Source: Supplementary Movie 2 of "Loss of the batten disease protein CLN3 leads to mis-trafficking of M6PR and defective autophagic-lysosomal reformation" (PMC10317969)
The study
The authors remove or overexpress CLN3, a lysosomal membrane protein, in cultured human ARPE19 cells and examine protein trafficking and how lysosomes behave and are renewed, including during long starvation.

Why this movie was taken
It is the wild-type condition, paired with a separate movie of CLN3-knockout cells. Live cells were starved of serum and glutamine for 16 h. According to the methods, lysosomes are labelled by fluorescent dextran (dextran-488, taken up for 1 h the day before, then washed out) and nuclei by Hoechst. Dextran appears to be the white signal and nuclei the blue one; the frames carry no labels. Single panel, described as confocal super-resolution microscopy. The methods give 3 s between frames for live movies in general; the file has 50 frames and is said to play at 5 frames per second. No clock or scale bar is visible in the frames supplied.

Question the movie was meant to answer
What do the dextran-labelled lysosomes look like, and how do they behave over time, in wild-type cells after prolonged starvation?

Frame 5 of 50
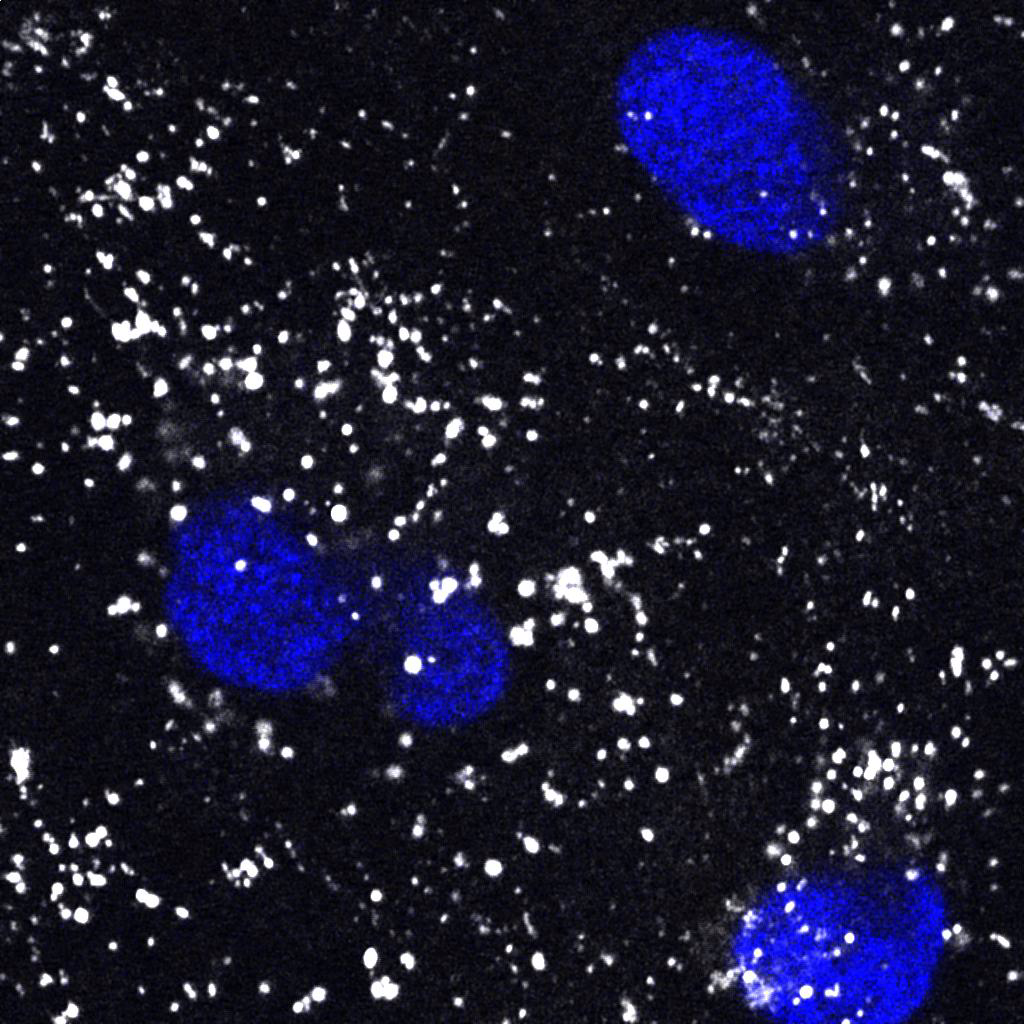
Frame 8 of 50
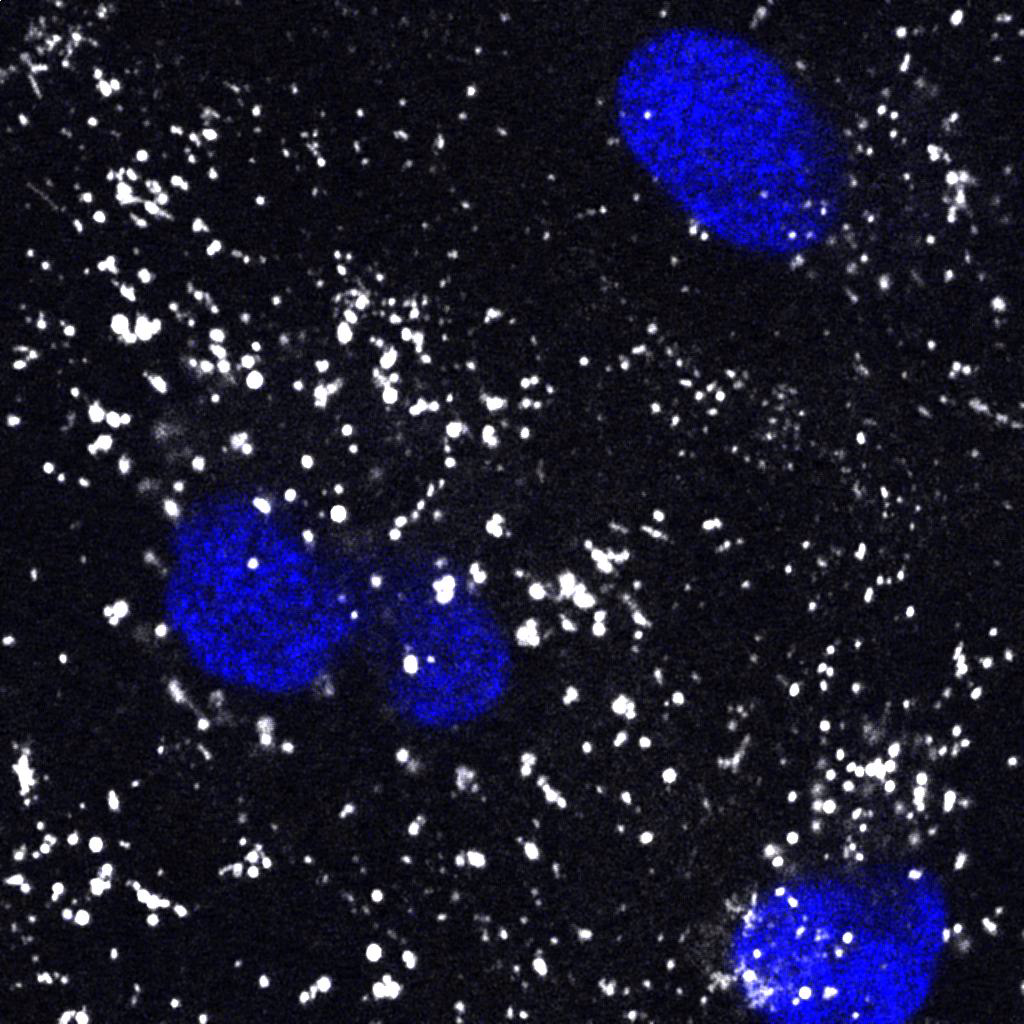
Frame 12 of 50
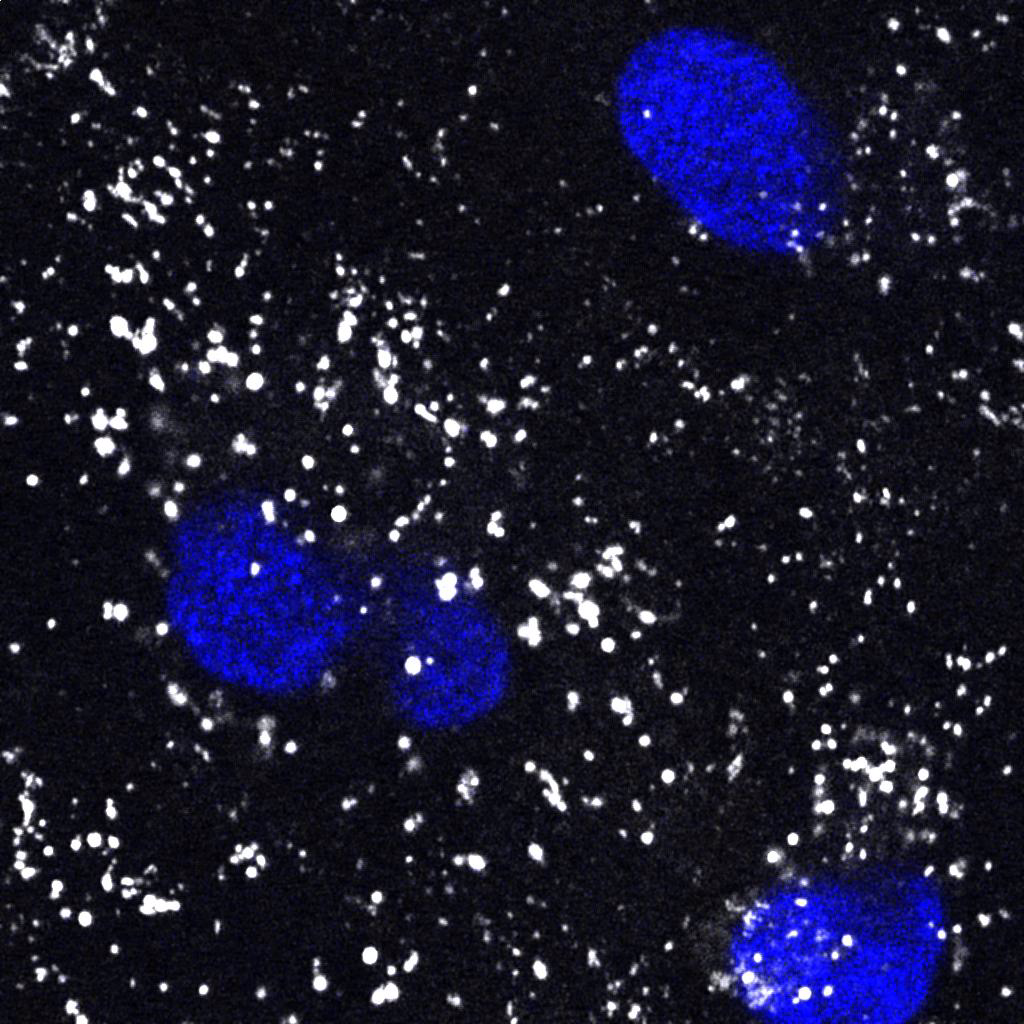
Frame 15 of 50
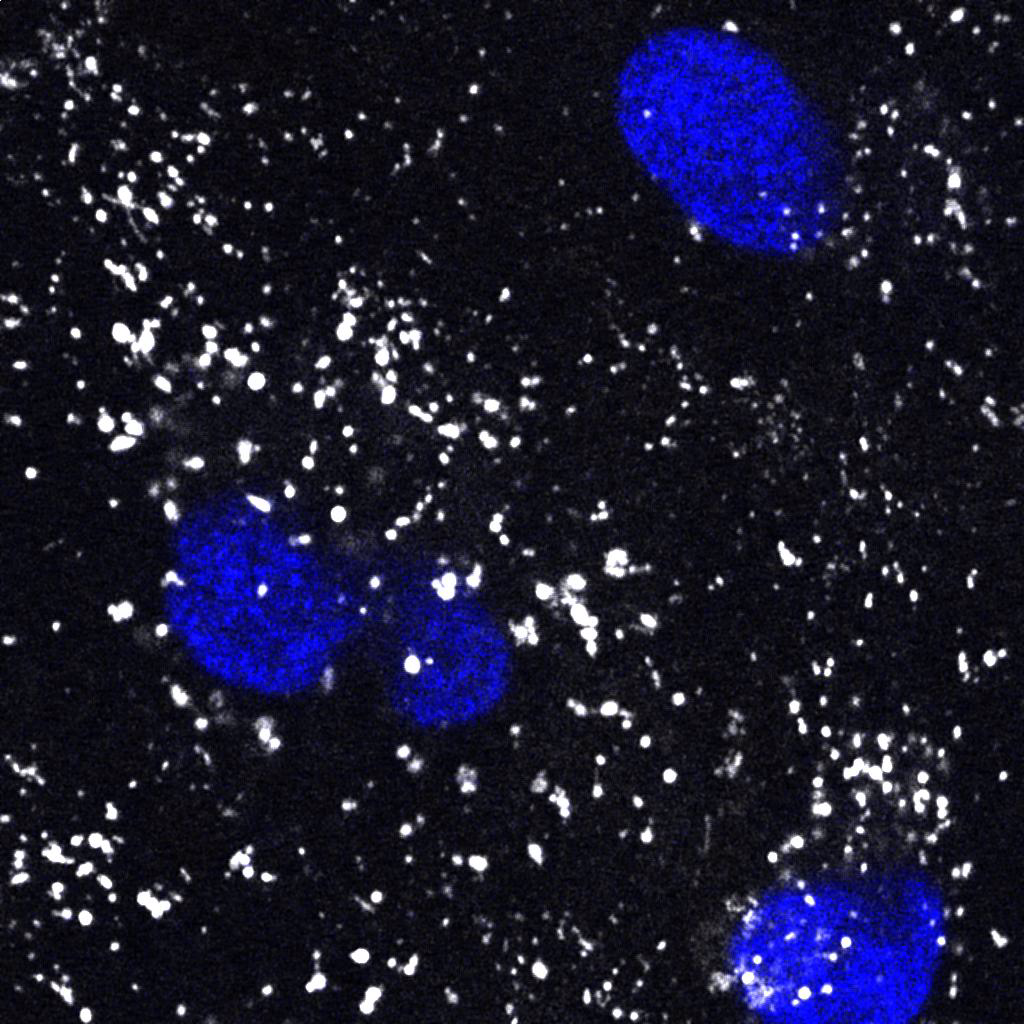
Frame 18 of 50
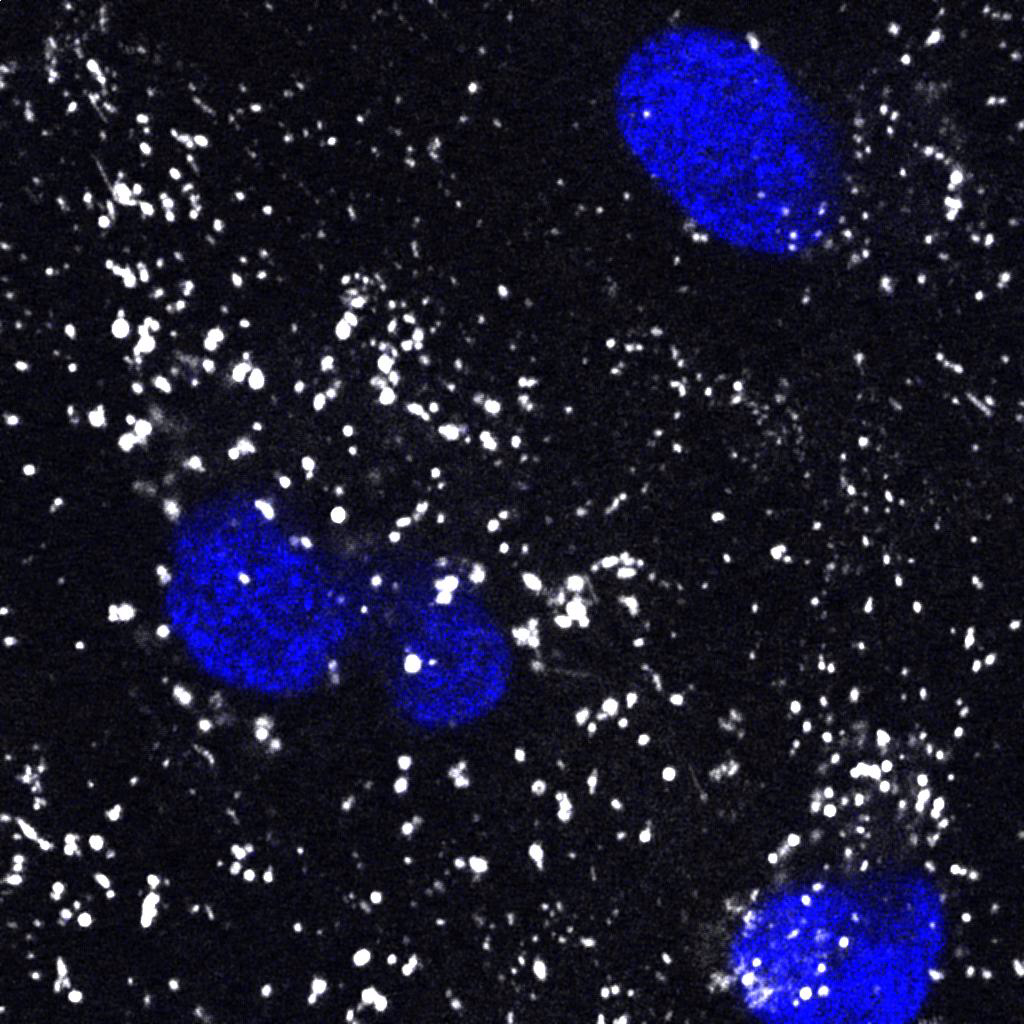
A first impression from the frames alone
One almost immobile lysosome extends tubules again and again in changing directions. Frames: fine threads recur in this crowd, visible in the whole field in frames 16-22, 26 and 50. The notes follow one bright body that keeps its place while its threads change direction, number and length. Most lysosomes nearby show none. Inference: this organelle may be in a distinct state, such as active clathrin and phosphoinositide budding sites, or it may sit where microtubules converge. Repeated extension without a visible product suggests probing or failed scission.

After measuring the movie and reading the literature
A parked lysosome repeatedly sprouts thin tubes
In one starved human cell, one big bright lysosome site out of 97 followed stays put for the whole movie while thin tubes leave it again and again in several directions, though some tubes belong to a neighbour and the site may not be a single lysosome.

Starved cells rebuild lysosomes by drawing thin membrane tubes from large digestive compartments. The first reader said that one nearly immobile lysosome does this repeatedly in changing directions. What cannot be tested comes first: this movie has no clathrin, lipid, motor or microtubule marker, the core of the body is 52-81% saturated, and there is one such site in one cell. Cause and single-organelle identity stay open.

The behaviour of the site is real. One of 97 tracked bodies, near x 123, y 191, stays within about 1.5 px SD for all 50 frames, about 150 s if the general 3 s interval applies. Threads leave it west, south-southeast, northwest, north and west again, roughly seven to nine episodes, mostly along the axis on which nearby lysosomes stream.

Is it exceptional? Two tests disagree. In a masked score of 12 similarly bright bodies it carried a thread in 7 of 8 tiles, the other 11 in 7 of 88, none above 2 of 8; masking was imperfect since I knew the site. The automated birth count, adjusted for brightness and crowding, gives only 8 against 3.25 expected, fourth most extreme, and some body would reach 8 by chance 60% of the time; longer cut-offs are weaker. The detector misses many hub threads visible by eye, but I cannot prove that this explains the gap.

Is it one lysosome? Not shown. A bridged neighbour moves closer, and in frames 21-22 its own thread passes below the hub. Is there no product? Doubtful: the long thread of frames 18-22 dims near its base and is gone by 23, and beads separate on the west thread in frames 47 and 49. Release and recoil both fit.

The two other movies gave no comparable site, but only two knockout and three overexpression bodies were viewed.

The source paper shows something close: Supplementary Fig. 8a follows, for 12 frames in an overexpressing cell, a bright node with lower tubules that then extends another up and left. Figures 6, 7 and 8 otherwise count tubules in stills or follow one tubule leaving. Elsewhere, larger lysosomal bodies are known to tubulate more, and tubes to bud off or spring back. What is left as new is the repeat history of one wild-type site. The ordinary explanation, starvation tubulation from a large parked body or tight group, is the best supported; a special molecular state is untested, and concentration of tubulation at few sites is at most a weak lead.

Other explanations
1. Several superposed or linked lysosomes contribute, so the site rather than one organelle is active (compatible with the best explanation): about 45%. For: companion and its passing thread, saturation. Against: NNW threads of 18-19 and W threads of 46-50 meet the bright hub side. Needed test, three-dimensional unsaturated imaging, cannot be run.
2. Microtubule crossing with passing tubules mistaken for outgrowths: about 15% as main cause. For: unattached thread beside the hub in frame 20. Against: attachment over several frames. Needs microtubule marker, not available.
3. Distinct clathrin/phosphoinositide state: about 15%, untested, no marker.
4. Failed scission or probing without product: about 15%. Against: in frame 22 thread intensity near its base drops to 36-42 (background 13) and it is gone by 23; beads separate on the W thread in 47 and 49. Release and recoil are not distinguished.
5. Selection of an extreme among many: about 25% that the site is not truly exceptional. For: covariate-adjusted births, any-body chance 0.60. Against: masked score.
6. Noise, drift or streak as full cause: about 3%; threads last several frames.

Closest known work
Nearest: PMC10317969 (source, opened), Supplementary Fig. 8a: same, a bright node bearing tubules in different directions; differs, overexpression, about 33 s, no repeat count.
PMC4823757 (opened, passages): tubulated lysosomes/autolysosomes are larger than average, KIF5B drives it, small vesicles mainly transported; differs, population percentages, no repeat history in passages read.
PMC4585463 (opened, passages): tubule buds off after about 30 s, or with VPS34 inhibition springs back after about 300 s; differs, one tubule followed.
PMC12459091 (opened, passages): JIP4 extends and RILPL1/dynein retracts tubules on damaged lysosomes; differs, LRRK2/damage.
PMC6697732 (opened, passages): WHAMM/actin at budding sites on autolysosomes; differs, no repeat count found.
Left as new: only the repeat history of one wild-type site, about 7-9 episodes over 50 frames.

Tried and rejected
Straight-ray detector: 14% of hub frames, tubes leave tangentially; dropped. First geodesic detector: insensitive; loosened in a check, then accepted haze and clusters. Uncorrected overdispersion of births (variance/mean 2.2) rejected as evidence for hot spots: mostly accounted for by brightness and crowding. KO detector hits viewed were touching vesicles. Companion distance tracking failed, wrong body. Overexpression movie has duplicated frames (228 of 453 near-zero steps), removed. Immobility as a predictor rejected (rho 0.34 the other way). Not runnable here: clathrin, PI(4,5)P2, KIF5B, microtubule, ER or autophagy markers; unsaturated z-stack; more wild-type movies.

